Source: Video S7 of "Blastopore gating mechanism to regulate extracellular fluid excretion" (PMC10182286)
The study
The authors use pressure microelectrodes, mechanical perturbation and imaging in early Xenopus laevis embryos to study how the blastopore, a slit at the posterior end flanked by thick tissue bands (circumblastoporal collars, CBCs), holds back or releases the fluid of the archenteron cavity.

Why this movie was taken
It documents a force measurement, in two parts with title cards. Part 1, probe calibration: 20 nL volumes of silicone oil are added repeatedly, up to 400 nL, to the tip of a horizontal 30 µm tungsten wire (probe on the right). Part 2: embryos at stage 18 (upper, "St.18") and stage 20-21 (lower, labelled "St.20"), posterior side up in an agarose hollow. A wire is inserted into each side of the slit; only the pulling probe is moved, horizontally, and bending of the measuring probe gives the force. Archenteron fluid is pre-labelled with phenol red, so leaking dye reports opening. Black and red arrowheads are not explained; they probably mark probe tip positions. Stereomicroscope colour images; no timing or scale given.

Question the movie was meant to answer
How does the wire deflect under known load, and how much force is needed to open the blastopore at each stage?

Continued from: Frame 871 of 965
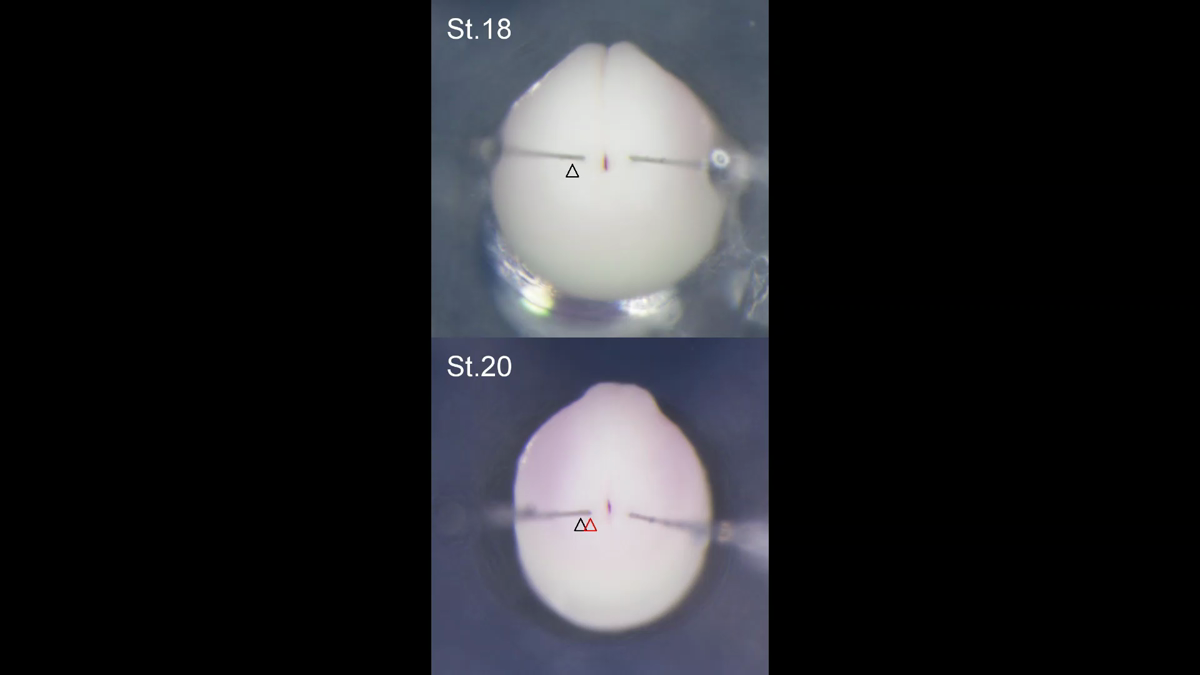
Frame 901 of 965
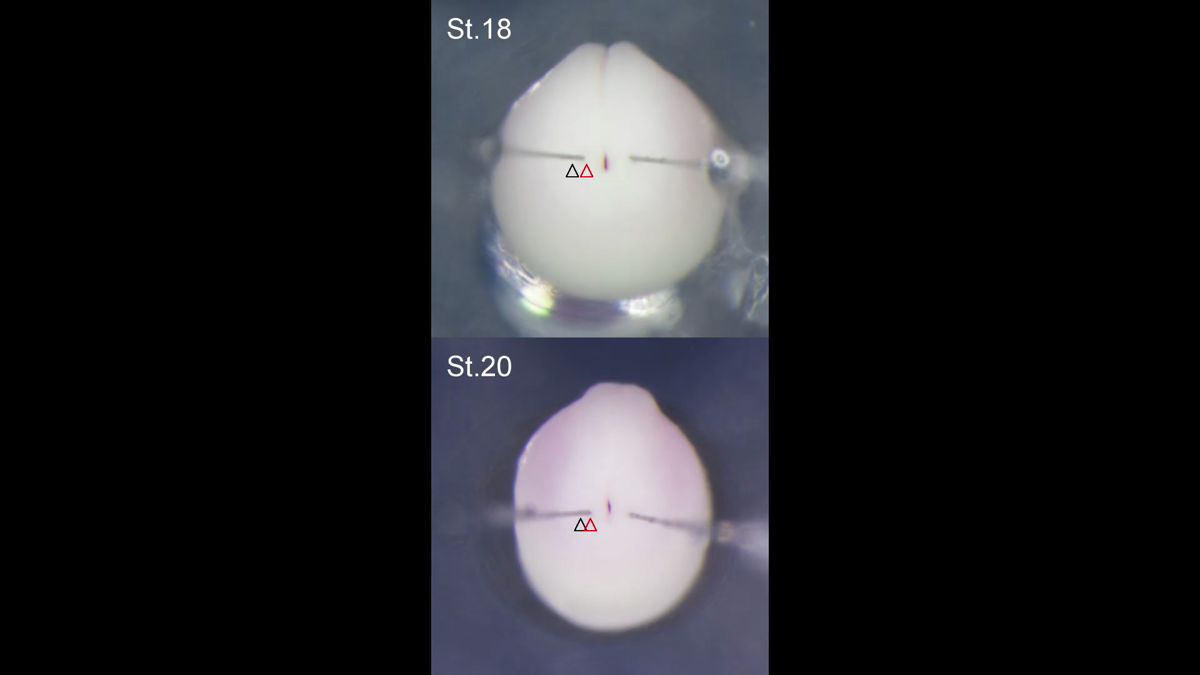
The stage 18 blastopore is now marked as open: a red arrowhead appears at its measuring tip just after phenol red became visible between the lips. This supports the reading that red marks where opening was scored. Both embryos are shown as held images, so neither their steadiness nor the lack of a plume shows that the tissue is holding.

The two marks can now be compared. The stage 18 collars dragged their wire about 1.3 to 1.4 times as far before opening as the stage 20–21 collars did. At equal magnification and wire stiffness, that is perhaps 70 versus 50 µm, or roughly 2–2.5 versus 1.5–2 µN. The tissue between the tips had lengthened by a similar fraction in both, about a quarter at stage 18 and a fifth at stage 20–21. The later closure may therefore give way at less force for about the same stretch, as softer collars or weaker lip cohesion would produce. Higher cavity pressure is less likely, because the authors report about 10 Pa in the archenteron at both stages. One embryo per stage cannot establish the difference.

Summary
The Xenopus blastopore works as a gate: two circumblastoporal collars press together across a slit and retain archenteron fluid. Adhesion, stiffness and perhaps active tension probably resist opening, while cavity pressure assists it. The clips carry no clock, so times are frame numbers.

From about frames 181 to 481, oil loads the measuring wire up to 400 nL. It bends in proportion to load, although pipette contact props it up during each dose. At frame 631 both blastopores are closed, without escaping dye. By 747 the stage 20–21 collars move together toward the pulling probe and drag the measuring wire, while stage 18 remains almost unmoved. By about 771 dye is strong in the older slit, a red arrowhead marks its measuring tip, and its image is held still from then on. The stage 18 collars load their wire from about 750, with a pause in the recording at about 771–800, and show dye from about 837. Their red arrowhead appears at 877, when that image is also held. Tissue thus carries tension before its lips part, and no plume is seen up to opening.

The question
The movie answers partly. The calibration is fairly clear: free positions at 120 nL (frames 269–277), 200 nL (325–333) and 400 nL (473–481) give a straight line, about 0.03–0.036 µN per µm, assuming oil slightly lighter than water and a 30 µm wire as scale. No unloading is shown.

The opening force is only estimated. The measuring tip moved about 70 µm at stage 18 and 50 µm at stage 20–21, suggesting roughly 2–2.5 and 1.5–2 µN. These figures assume equal magnification, the same wire stiffness and comparable loading points. They are of the same order as the convergence forces of about 2 µN that early neurula explants of the ring around the blastopore generate (PMC5896886). One embryo per stage cannot establish a stage difference.

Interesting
First, the older blastopore opened at about a quarter less wire deflection, although the tissue between the tips had stretched by a similar fraction (about 20% against 24%). The gate may soften or lose cohesion before stage 20–21. A rise in cavity pressure is a weaker explanation: the authors report about 10 Pa at both stages, which over a patch 0.1 mm across is only about 0.1 µN. Confidence is low. Repeated pulls at fixed speed, with pressure recorded and then relieved, would separate these explanations.

Second, the collars moved together before parting, and surrounding tissue moved with them. At stage 18 the neural groove travelled nearly as far as the slit while the ventral side stayed put; at stage 20–21 the ridge and flanks moved part of the way. Closure tension may be shared with surrounding tissue, but an embryo tilting in its hollow would look the same. Strain mapping, laser cuts beside the collars and myosin inhibition could test this.

Third, dye became visible in both slits without an external plume. Each image is held once opening is marked, so this cannot show that a deeper contact still seals. In the authors' companion pressure recording, phenol red leaving the blastopore forms a spreading cloud within seconds, so a few more seconds of live recording might have shown one here. In another companion recording, a blastopore disturbed by bead insertion closes again within about 8 s, so release of the pull should be filmed too. Fluorescent dextran in the cavity, imaged in optical section during slow pulling with simultaneous pressure recording, would show where and when the seal fails.

